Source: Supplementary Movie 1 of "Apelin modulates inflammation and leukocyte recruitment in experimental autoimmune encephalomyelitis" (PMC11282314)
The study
The authors test how the peptide apelin (form A13) and its receptor APJ/Aplnr on endothelial cells affect inflammation and leukocyte traffic, using a mouse model of multiple sclerosis and cultured human endothelial cells (HUVECs).

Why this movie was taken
It is the control condition of a flow assay with four conditions (tdTomato or APJ-GFP HUVECs, each with or without A13). The HUVEC layer here expresses tdTomato without APJ, was pretreated with LPS (10 ng/mL, 4 h) to mimic inflammation, and got no A13. Human CD4+ T cells from blood donors are injected upstream under flow (0.8 dyn/cm²). Single phase-contrast panel, 10x objective; no fluorescence is shown. In phase contrast the authors score T cells above the layer as white and those that have crossed it as black. The printed clock runs 00:00 to 19:34 (taken as min:s); 57 frames, so about 21 s apart in this file, although the methods say images were taken about every 5 s. Scale bar 100 µm.

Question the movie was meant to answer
How do T cells interact with control endothelial cells under flow over about 20 min?

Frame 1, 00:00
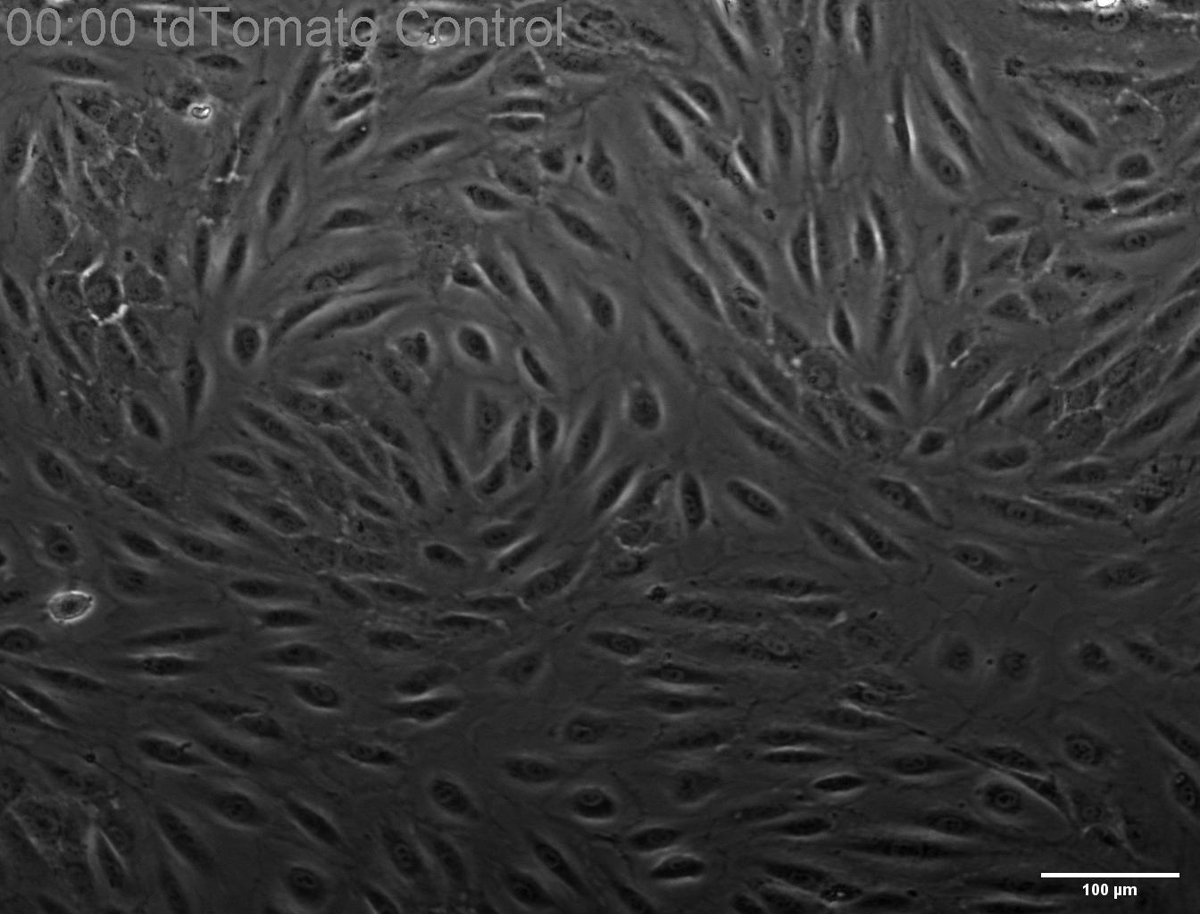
Human endothelial cells form a model vessel lining here, and an inflamed lining normally recruits leukocytes out of flowing blood. In endothelium generally, LPS acts through TLR4 and NF-κB to raise E-selectin, VCAM-1, ICAM-1 and surface chemokines. Passing T cells are slowed by tethering, then arrest as chemokine signals activate their integrins LFA-1 and VLA-4; they crawl and may squeeze through, usually at cell junctions. This layer lacks introduced APJ and receives no apelin, so it sets the baseline for how many T cells an inflamed layer captures and lets through at 0.8 dyn/cm², a low, venule-like shear.

At this moment the endothelium is essentially confluent and no T cell can be confidently identified on it, so recruitment has not visibly begun. Spindle-shaped to polygonal cells, with oval nuclei and nucleoli, pack into swirls rather than sharing one axis, as expected if flow has been too brief to align them. Scattered patches have ruffled, bright borders, perhaps locally stressed or overlapping cells. The bright-rimmed body at the left is about 30 µm across, too large for a T cell and probably a rounded endothelial cell. A few small dark bodies already present are probably debris, and should not be mistaken later for transmigrated T cells.

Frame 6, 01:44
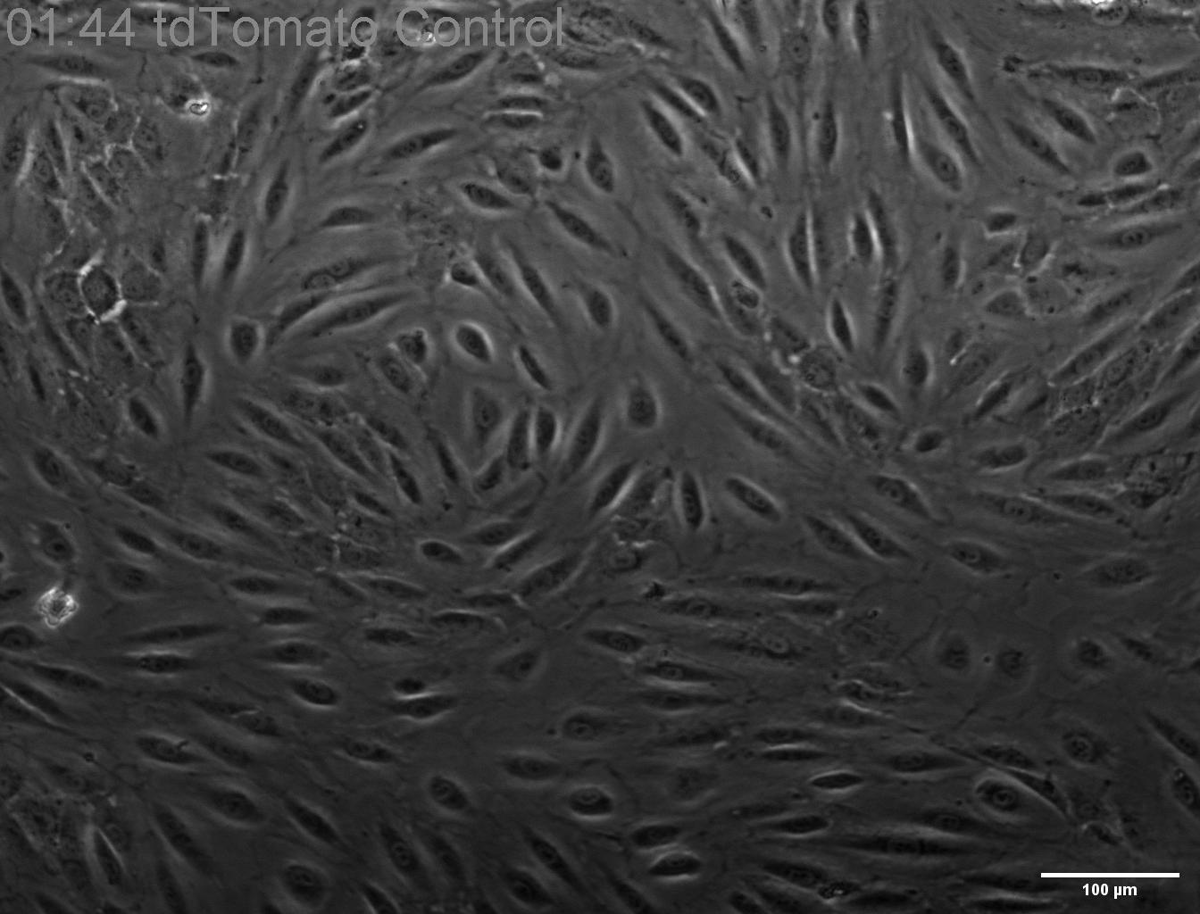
T cell recruitment still has not visibly begun: no small bright cell has settled on the endothelium, so the T cells either have not arrived or are not being held. Frames about 21 s apart would miss cells that pass or roll by quickly. The neighbouring endothelial cells keep their shapes and contacts with no new gaps, so nearly two minutes have caused no obvious retraction.

The clear event is in the rounded cell at the left, probably endothelial given its size. It is a smooth oval at first, contracts by about 00:41, and from 01:02 has a knobbly outline that keeps changing shape. This looks like blebbing, in which actomyosin contraction drives cytoplasm out where membrane separates from the cortex, a process fast enough to fit this timing. Apoptosis, where caspases activate ROCK1, is a likely cause, but dividing cells also bleb, and phase contrast cannot yet separate the two. Nothing here ties it to T cells.

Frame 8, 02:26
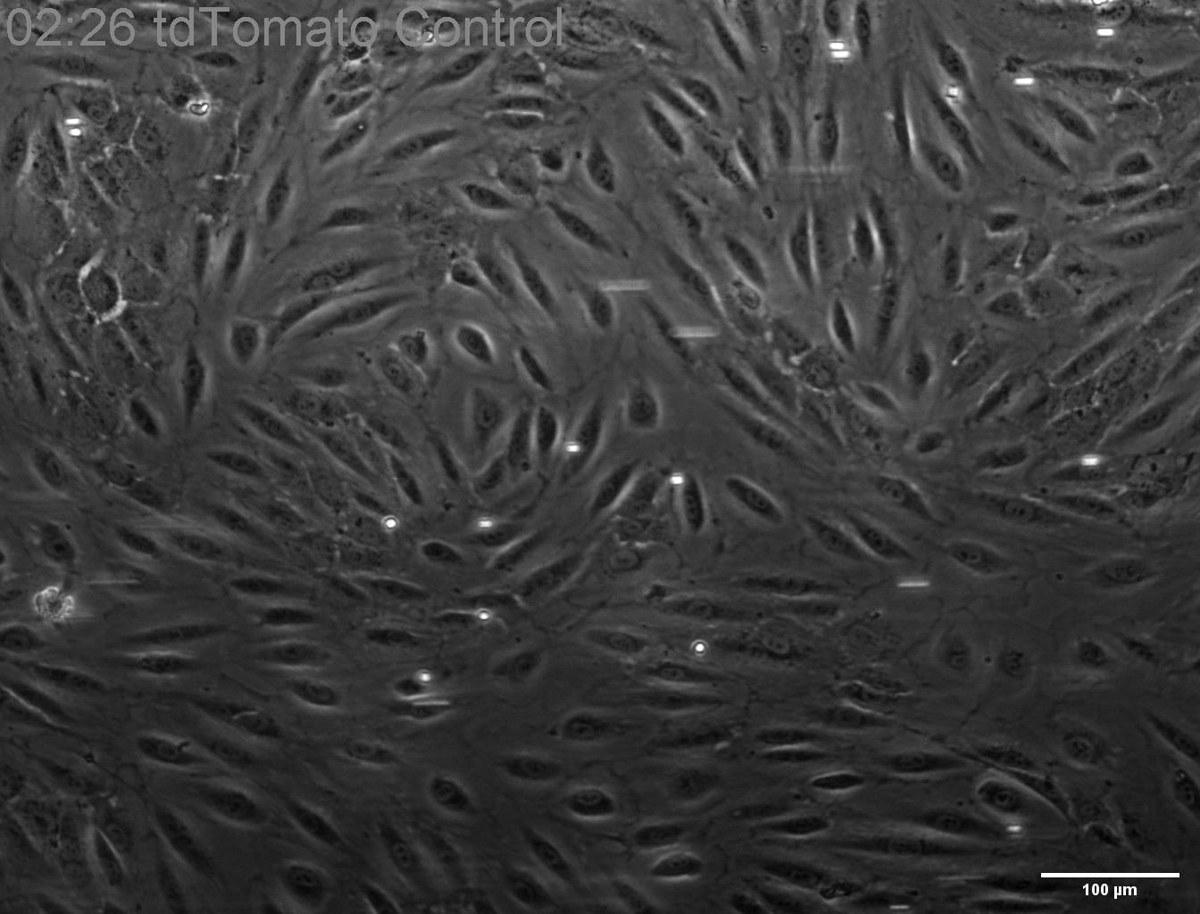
T cells have now reached the inflamed endothelium and are making first contact, the start of capture. A few small bright cells appear at 02:05 and well over a dozen by 02:26, all white, so above the layer. Cells moving during the exposure smear along the flow axis, so their shapes report speed. Faint long streaks are probably cells carried freely above the endothelium, short bars are slower cells near or touching it, and the few crisp, round cells are nearly still. Selectin and VCAM-1 bonds probably provide this braking, although fluid also moves slowly beside the wall.

Firm arrest is not yet shown: none of the cells seen at 02:05 remains in place 21 s later, so the round ones may be only briefly tethered. The endothelial layer stays closed, with no visible crossing. The blebbing cell has become more granular and ragged, which leans toward apoptosis without proving it.

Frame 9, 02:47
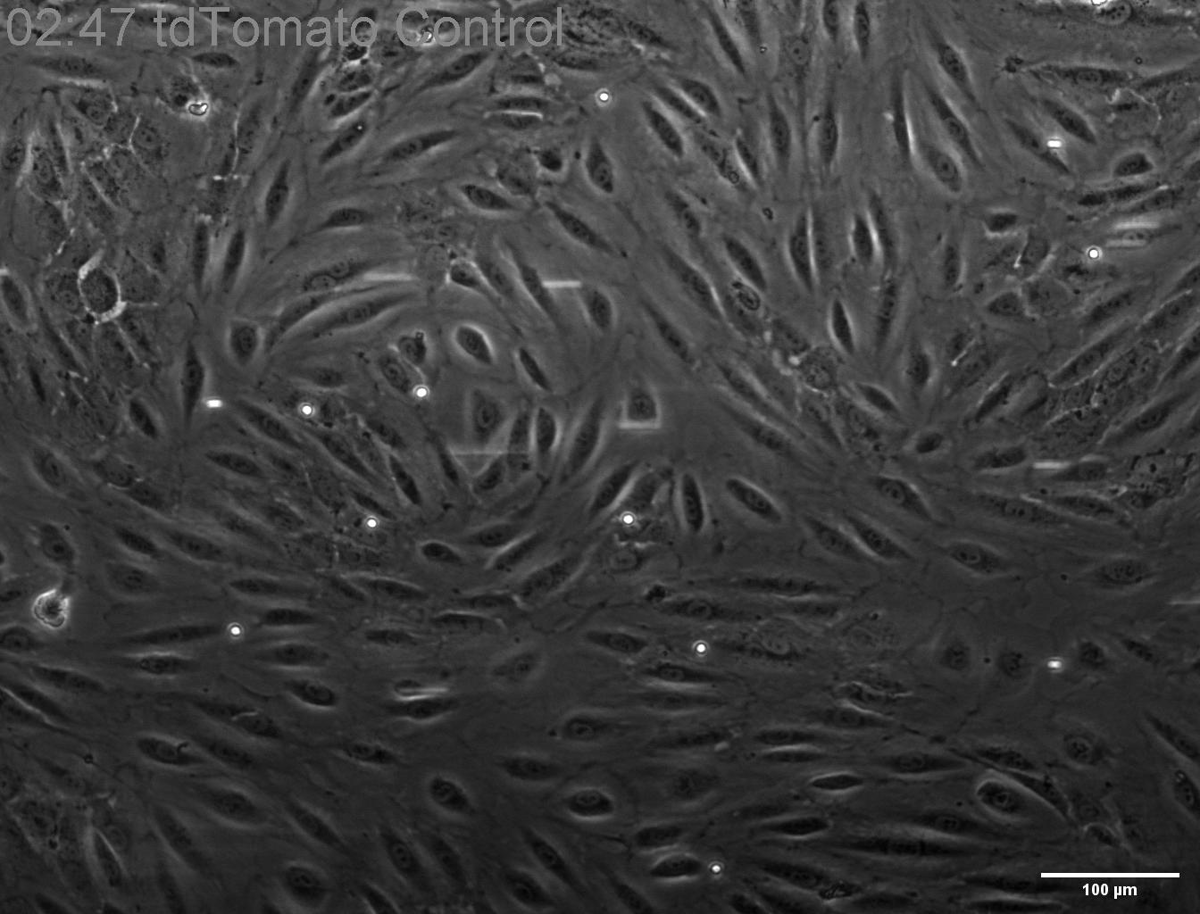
The inflamed endothelium has begun to hold T cells: one round cell, over the lower centre of the layer, sits within about a micrometre of its position 21 s earlier. This is the first good candidate for firm arrest, probably through LFA-1 and VLA-4 gripping ICAM-1 and VCAM-1, although a long tether remains possible. Another cell may have slid about 14 µm along the flow axis, as slow rolling would do, but a replacement cell passing on the same line would look alike.

Most other T cells seen at 02:26 have left their places, so many contacts are still brief. Yet about nine cells are now crisp and round, roughly twice as many as before, so more are nearly stationary at once. All remain white and rounded, with no clear spreading, crawling or crossing.

The blebbing cell has changed from granular to smoother, larger lobes, so its cortex is still active and its fate unsettled.

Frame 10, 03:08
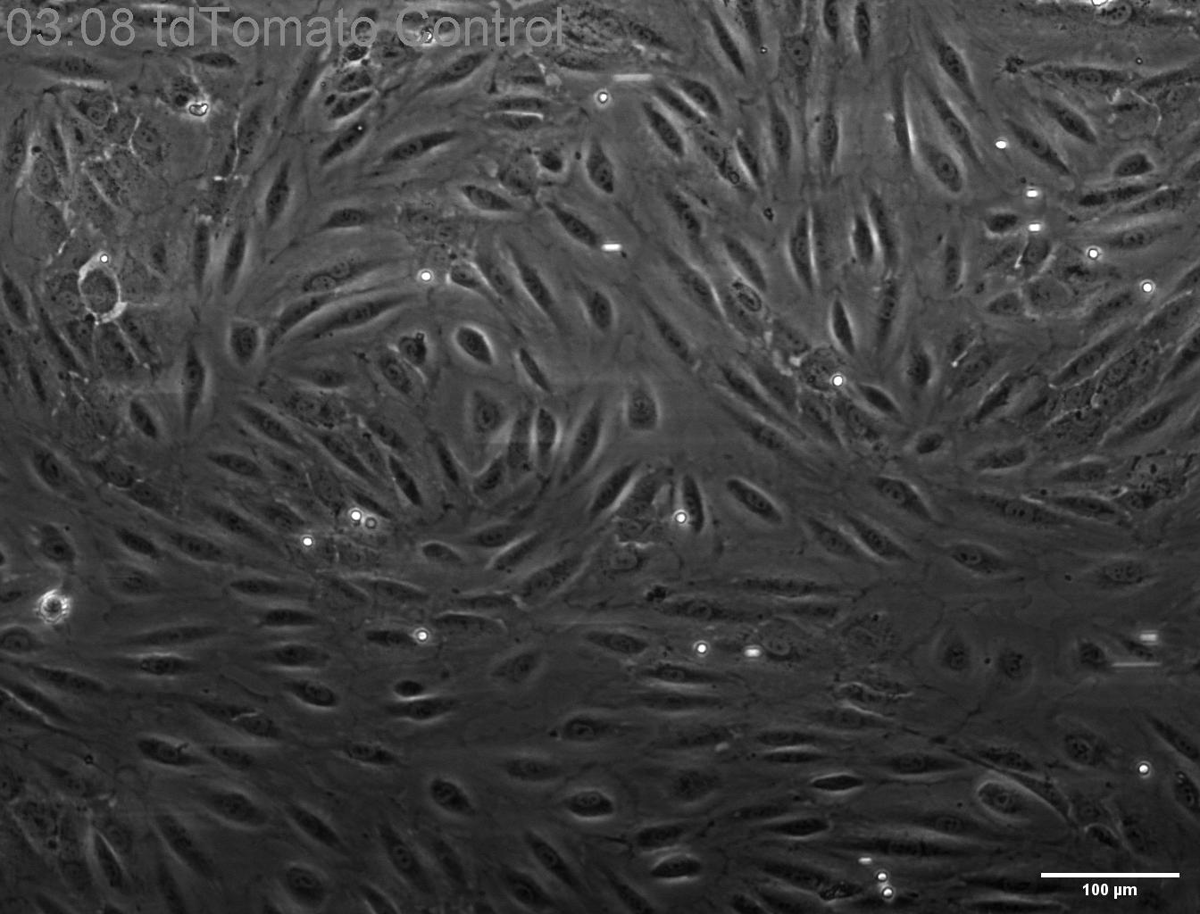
The inflamed endothelium is now holding T cells more firmly. The cell arrested over the lower centre has kept its place for a third frame, about 42 s, which favours integrin-mediated arrest over a passing tether. Two others, near the top centre and upper right, have stayed put since 02:47. Crisp, round cells rise from about nine to about fourteen, but most are newcomers and several earlier ones have gone, so capture and release run side by side.

One T cell left of centre stays in place but turns from bright white to a dim grey ring, while a new white cell stops about 11 µm away. The dimmed cell has probably begun to flatten against the endothelium, making it thinner and less refractile. Crossing is possible but would be very quick, and a focus change or damaged cell is not excluded.

The blebbing cell is now more compact and studded with small knobs, still active and unresolved.

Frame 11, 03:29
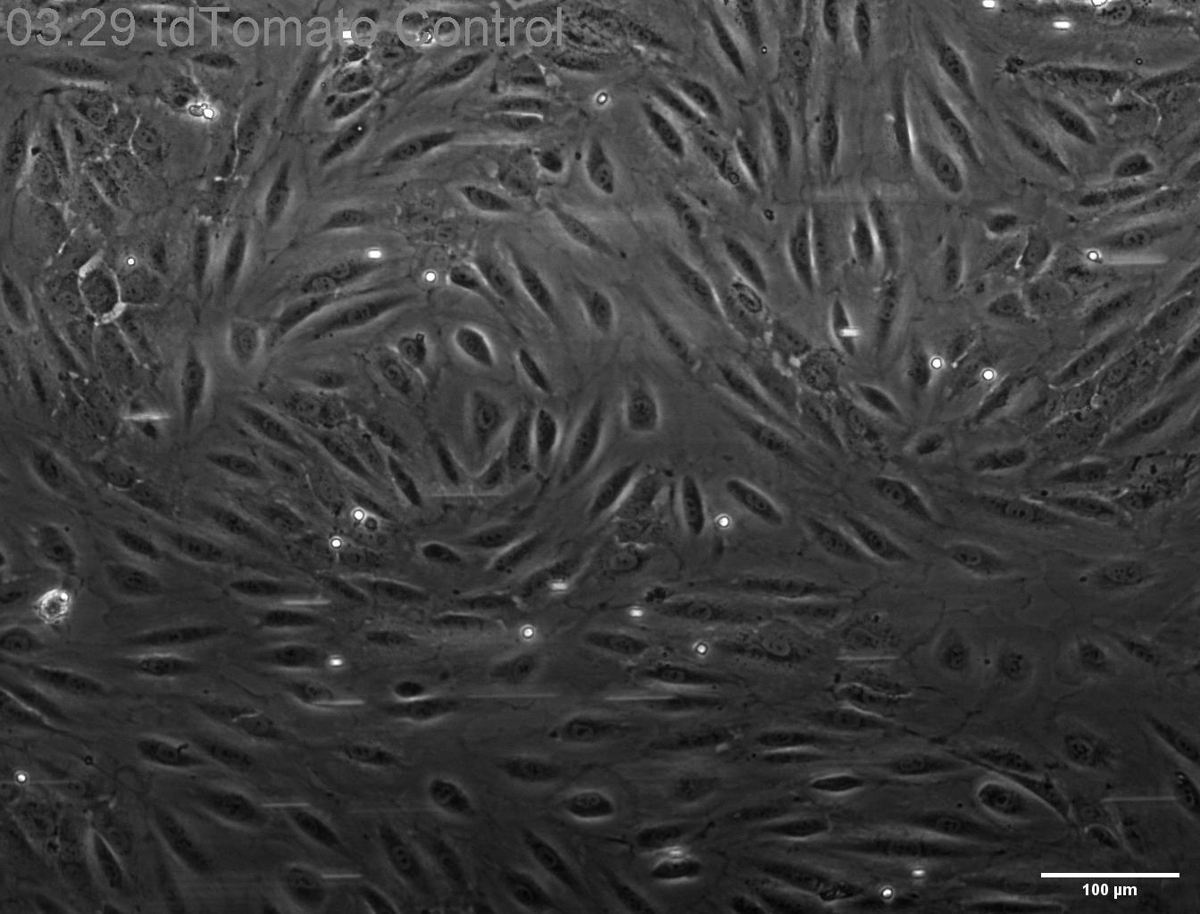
The T cells held longest are now changing from stopped to spreading. The cell at the top centre keeps its place but has gone from a bright disc to a dimmer, tilted oval, and the upper-right cell is also less evenly round. Early polarisation and flattening would look like this, probably driven by integrin and chemokine signals to actin. The lower-centre cell has now held for about 63 s.

The dimmed cell left of centre has darkened further without moving, making it the best crossing candidate so far. A flattened cell still on top of the layer, or a damaged one, remains possible.

A round white body the size of the arrested T cells has appeared on the shoulder of the blebbing cell, so a T cell has probably landed there; a bright bleb is the alternative. Since the blebbing began before any T cell arrived, this contact did not start it.

Other T cells appear to creep or roll: the best matches shift about 2 to 30 µm, all left to right, suggesting that is the flow direction. That is at most about 1.5 µm/s, though replacement by new cells cannot be excluded. Crisp cells number about thirteen, so losses roughly balance arrivals.

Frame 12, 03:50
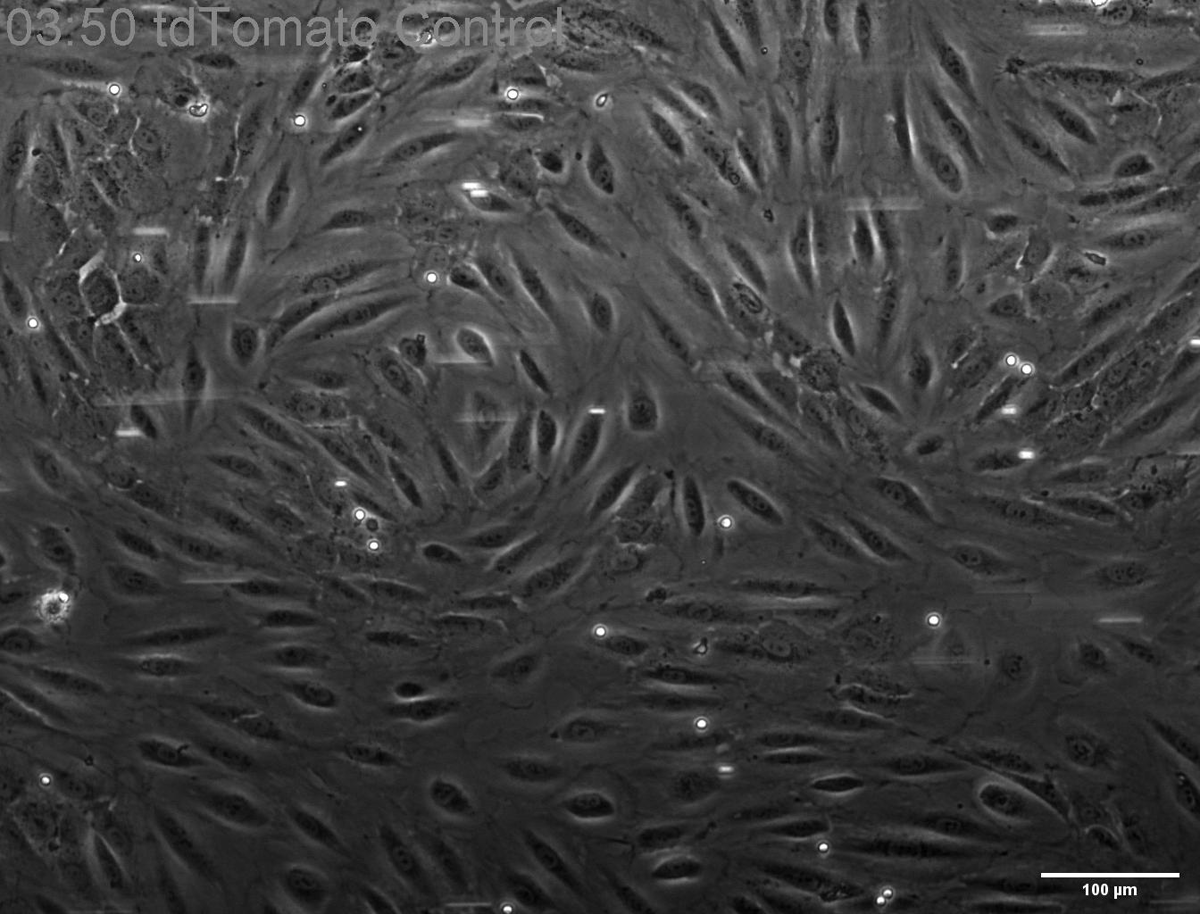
The earliest arrested T cells are now clearly changing shape on the inflamed endothelium. The lower-centre cell, held for about 84 s, has gone from a round white cell to a dim, irregular body in the same place, and the upper-right cell has become a low, angular shape. The top-centre cell remains a tilted oval. Three cells altering at their arrest sites strengthens the spreading reading. Integrin adhesion has probably triggered actin-driven flattening, which would lower drag and prepare for crawling. Their darkening alone does not show crossing.

The dark cell left of centre neither moves nor changes further, so its crossing remains unproven.

Three round cells nearby or above it stay within about 2 µm, while possible matches elsewhere shift roughly 17 to 52 µm rightward, up to 2.5 µm/s, consistent with rolling unless newcomers replaced them. Crisp cells rise to about sixteen, so capture slightly outpaces release and spreading. The endothelium shows no new gaps.

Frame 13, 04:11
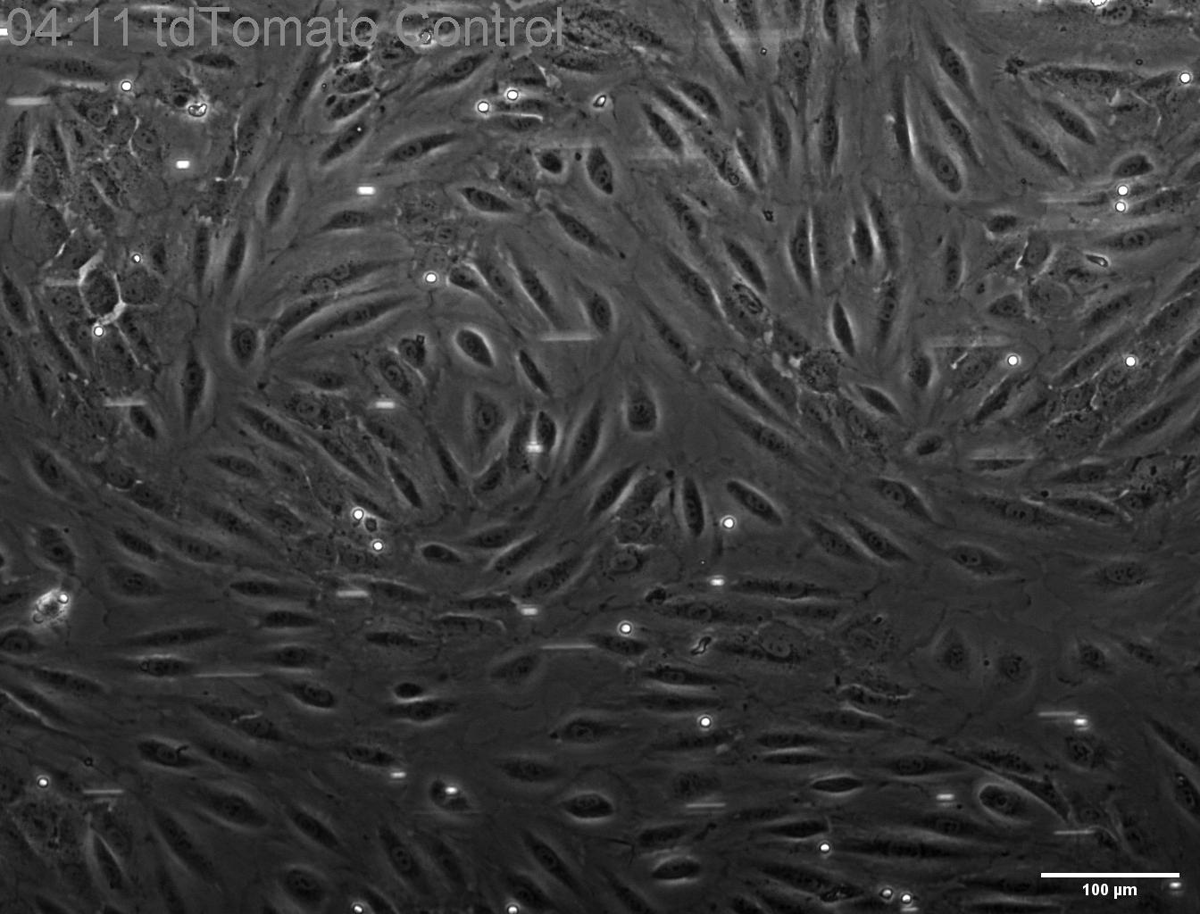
The inflamed endothelium is now keeping a growing share of the T cells it captures. About ten crisp, round cells hold within roughly 3 µm of their 03:50 positions, and the total rises from about eighteen by this count to about twenty-two. Integrin-supported arrest is therefore probably accumulating, although one cell of the close pair at the right has left while its neighbour stays, so grip still varies from cell to cell.

The lower-centre T cell is drawn into a thin, curved shape at its arrest site, and the top-centre and upper-right cells also remain non-round. This fits continued actin-driven spreading and polarisation, but none has clearly crawled away or crossed. The dark cell left of centre is unchanged.

A newly stopped T cell sits beside a bright endothelial border, too little to show a preference for junctions. The blebbing cell has become more elongated and uneven, so it is still changing shape and its fate remains unsettled.

